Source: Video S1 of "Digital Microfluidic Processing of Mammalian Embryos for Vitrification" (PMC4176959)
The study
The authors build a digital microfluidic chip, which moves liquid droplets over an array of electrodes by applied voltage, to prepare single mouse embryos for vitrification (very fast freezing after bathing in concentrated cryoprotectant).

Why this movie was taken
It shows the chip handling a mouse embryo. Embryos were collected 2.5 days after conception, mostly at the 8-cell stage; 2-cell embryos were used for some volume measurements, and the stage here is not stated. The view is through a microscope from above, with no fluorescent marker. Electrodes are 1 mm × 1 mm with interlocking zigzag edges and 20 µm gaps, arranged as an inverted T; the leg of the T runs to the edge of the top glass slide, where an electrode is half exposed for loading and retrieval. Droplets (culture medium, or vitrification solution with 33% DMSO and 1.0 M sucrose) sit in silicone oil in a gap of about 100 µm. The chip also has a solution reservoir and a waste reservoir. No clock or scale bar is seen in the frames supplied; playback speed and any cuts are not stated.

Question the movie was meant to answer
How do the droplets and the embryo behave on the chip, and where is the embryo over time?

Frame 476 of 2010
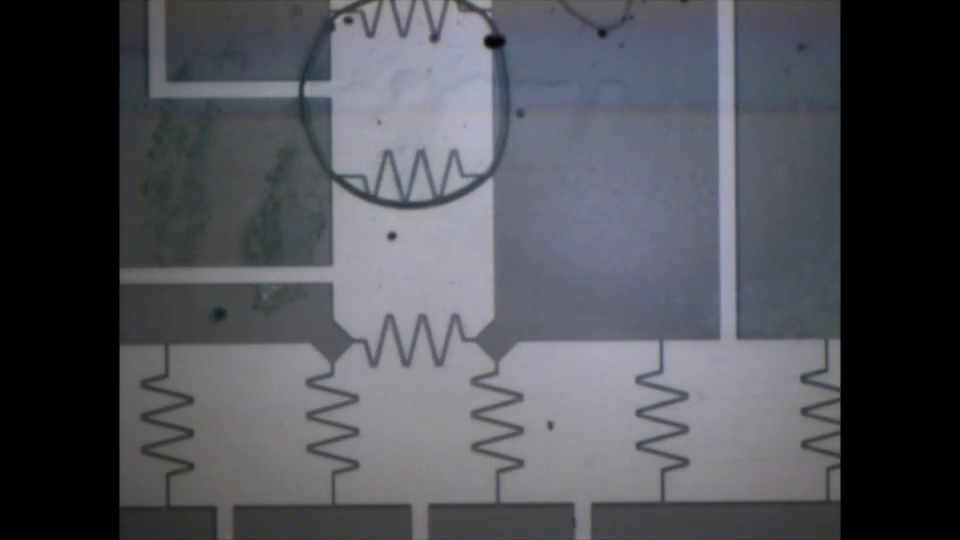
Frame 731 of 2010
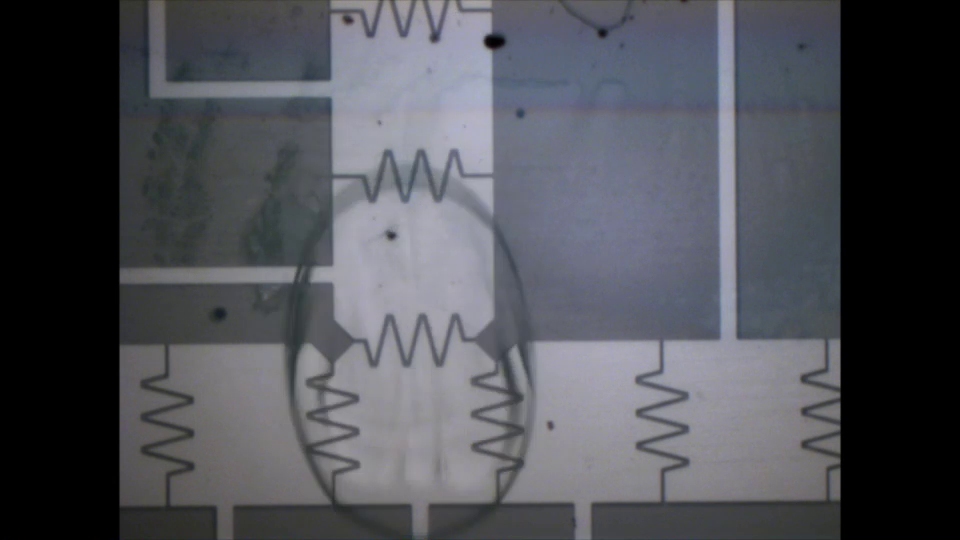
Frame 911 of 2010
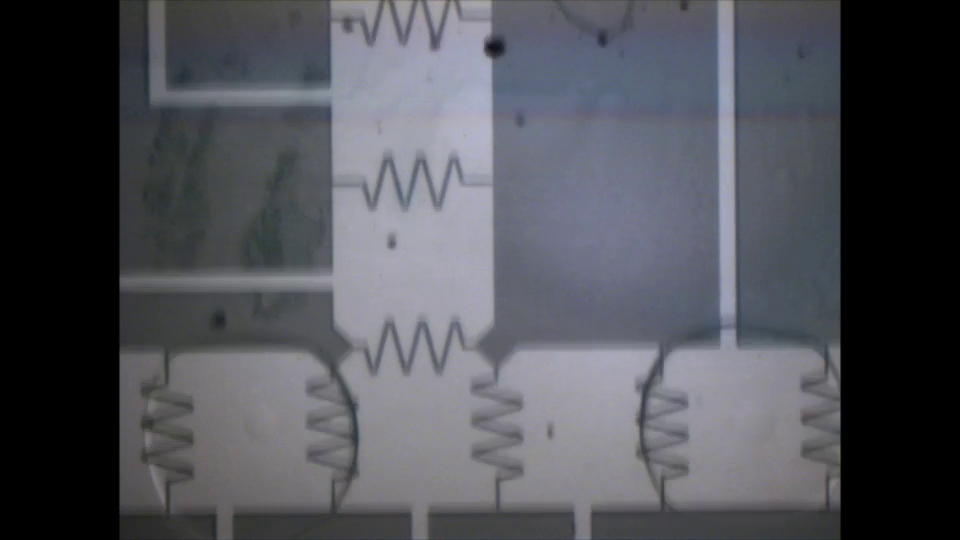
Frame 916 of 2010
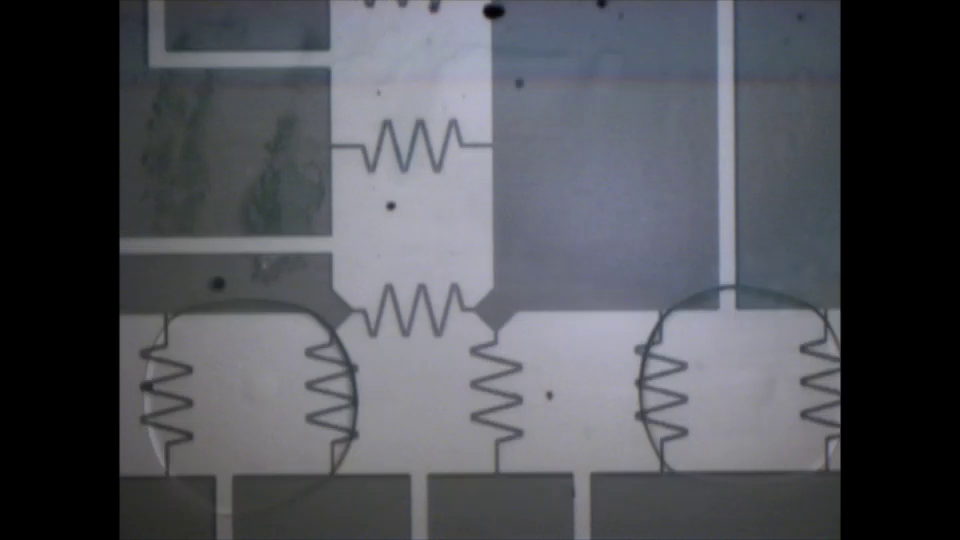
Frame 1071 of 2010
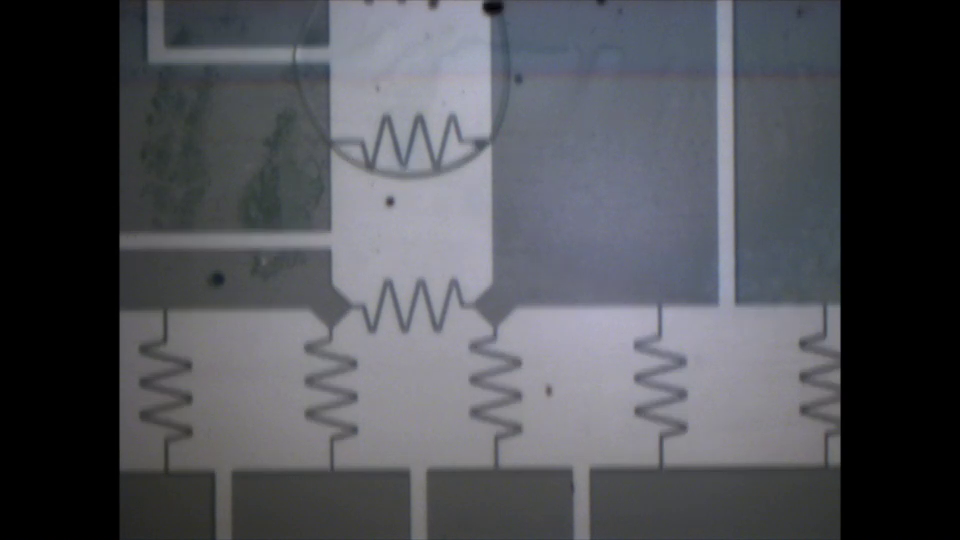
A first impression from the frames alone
Droplet outline contrast may report cryoprotectant concentration without a label. Seen: the outline is dark in the starting droplet, thinner after the first addition, almost invisible after the second (1318-1641), and visible again in the retrieval recording. Established: DMSO and sucrose raise refractive index, and aqueous medium starts below typical silicone oil. Inference: the second mixture passes near the oil's index, so the outline marks how far exchange has gone. Its return at retrieval could mean that a further unseen enrichment overshot the match, but a different recording, focus or composition is equally possible. This could reveal the concentration around the embryo in real time.

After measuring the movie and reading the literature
Droplet edges fade, then reverse, as antifreeze rises
In one run, as antifreeze is mixed into the drop carrying a mouse embryo, the drop's dark outline fades almost to nothing and its light and dark sides swap, as expected if the drop passes the point where it bends light exactly as much as the surrounding oil.

Untested first: no refractive index was measured, voltage was not controlled, there is one run, and no second movie exists. The cause below is inferred.

An embryo about to be vitrified passes from culture medium into concentrated cryoprotectant, and its survival depends on what surrounds it. On this chip that concentration is only calculated from droplet areas. The first reader noticed the droplet's outline changing and asked whether it reports concentration.

The fading is real. Compared with empty chip at matched places, the medium droplet's outline is very dark, the first mixture's is under half as strong, and most of the second mixture's is lost in noise. Focus was steady between the two mixtures, less so before them.

The outline also reverses. After the first addition the left daughter's left edge is bright (9 of 9 frames after the view shift; 8 earlier frames are too weak to call). After the second it is dark in 20 of 20, one of them at noise level. The right daughter's bottom edge goes from bright (23 of 24) to dark (15 of 15), but weakly and not in the blue channel. The parent droplet, seen while splitting, agrees. Pure cryoprotectant droplets have the second mixture's sign (26 of 26 frames, 2 droplets). Frames are repeats: the independent count is one reversal, seen at two of two daughter positions.

A prism does this when its index passes that of its surroundings. I infer that the drop crosses the oil's index between about 50% and 75% cryoprotectant (areas). Recalled indices agree on the crossing but predict a larger overshoot than seen. Electrode voltage or changed edge shape remains possible, at about 12%.

This narrows the proposed readout. The first mixture and pure cryoprotectant both have dark edges, so darkness alone cannot give concentration. Sidedness might, after calibration. A different run in Fig 3A shows a thin cryoprotectant outline and a darker first-mix outline, so contrast does not carry over. Visibility at retrieval is not evidence: that droplet is about 1.4 times larger, in another scene.

The paper shows outlines of different thickness without comment and reports no such effect in the text read. The nearest known work, PMC9317764, opened, shows confined syrup drops losing their dark ring as their index nears that of the oil. What remains new is the reversal within one embryo-loading run: a modest new case of known optics.

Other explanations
1. Focus, light or compression change: about 4%. Fixed edges and brightness hardly change from mix 1 to mix 2, and this would not swap sides at two positions. Sharpness did fall between medium and mix 1, so part of that first fade could be focus.
2. Meniscus shape changed by voltage or by cryoprotectant: about 12% as the main cause. For: voltage state is not shown and was not controlled; shapes differ slightly. Against: same electrodes and similar outlines with opposite sidedness; near-complete loss of contrast is hard to get from shape alone.
3. Incomplete mixing: likely during f1197-1213 (streaks); does not explain stable readings in resting mix 2 daughters (34 of 35 frames near a constant value).
4. Field position or off-axis light alone: about 1%; excluded by matched positions, though it explains why rims are one-sided. 
5. (Separate question) Retrieval rim: further enrichment about 30%; different droplet, recording or lighting about 70%. Fig 2C retrieval stills also show thin visible rims, but composition is not given.

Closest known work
PMC9317764 (opened), 'The Dark Annulus of a Drop in a Hele-Shaw Cell...': corn-syrup drops confined in mineral oil; ring width 103, 37, 9 um at 18, 67, 82% syrup, and no visible ring at 95% (drop index 1.468, oil 1.467), with unchanged meniscus shape and a ray model. Same: outline of a confined drop thins and vanishes with solute. Different: separate static drops, no drop taken clearly past the match, no reversal of sidedness in the passages read, no cryoprotectant or embryo.
PMC4176959 (source, opened): same data; effect not reported.
Not opened, search text only: PMC5047046 (sucrose or glycerol makes emulsions transparent by matching); PMC6187763 (review of optofluidic refractometers); PMC10764471 (cryoprotectant exchange judged by osmolality).
Left as new: the reversal of sidedness within one stepwise mixing run on an embryo chip.

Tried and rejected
Polar unwrapping in a check was spoiled by NaNs from black borders; redone in a check. Whole-field rim energy during the second mixing showed no clean fall, being dominated by alignment residue and captions; it gives no support and is not used. Areas of merged droplets cut by the frame were discarded. The missing empty-chip control for the right bottom rim was run in a check. Retrieval polarity was not used: different place, light and droplet size. Reader's idea that retrieval shows overshoot: untestable here.

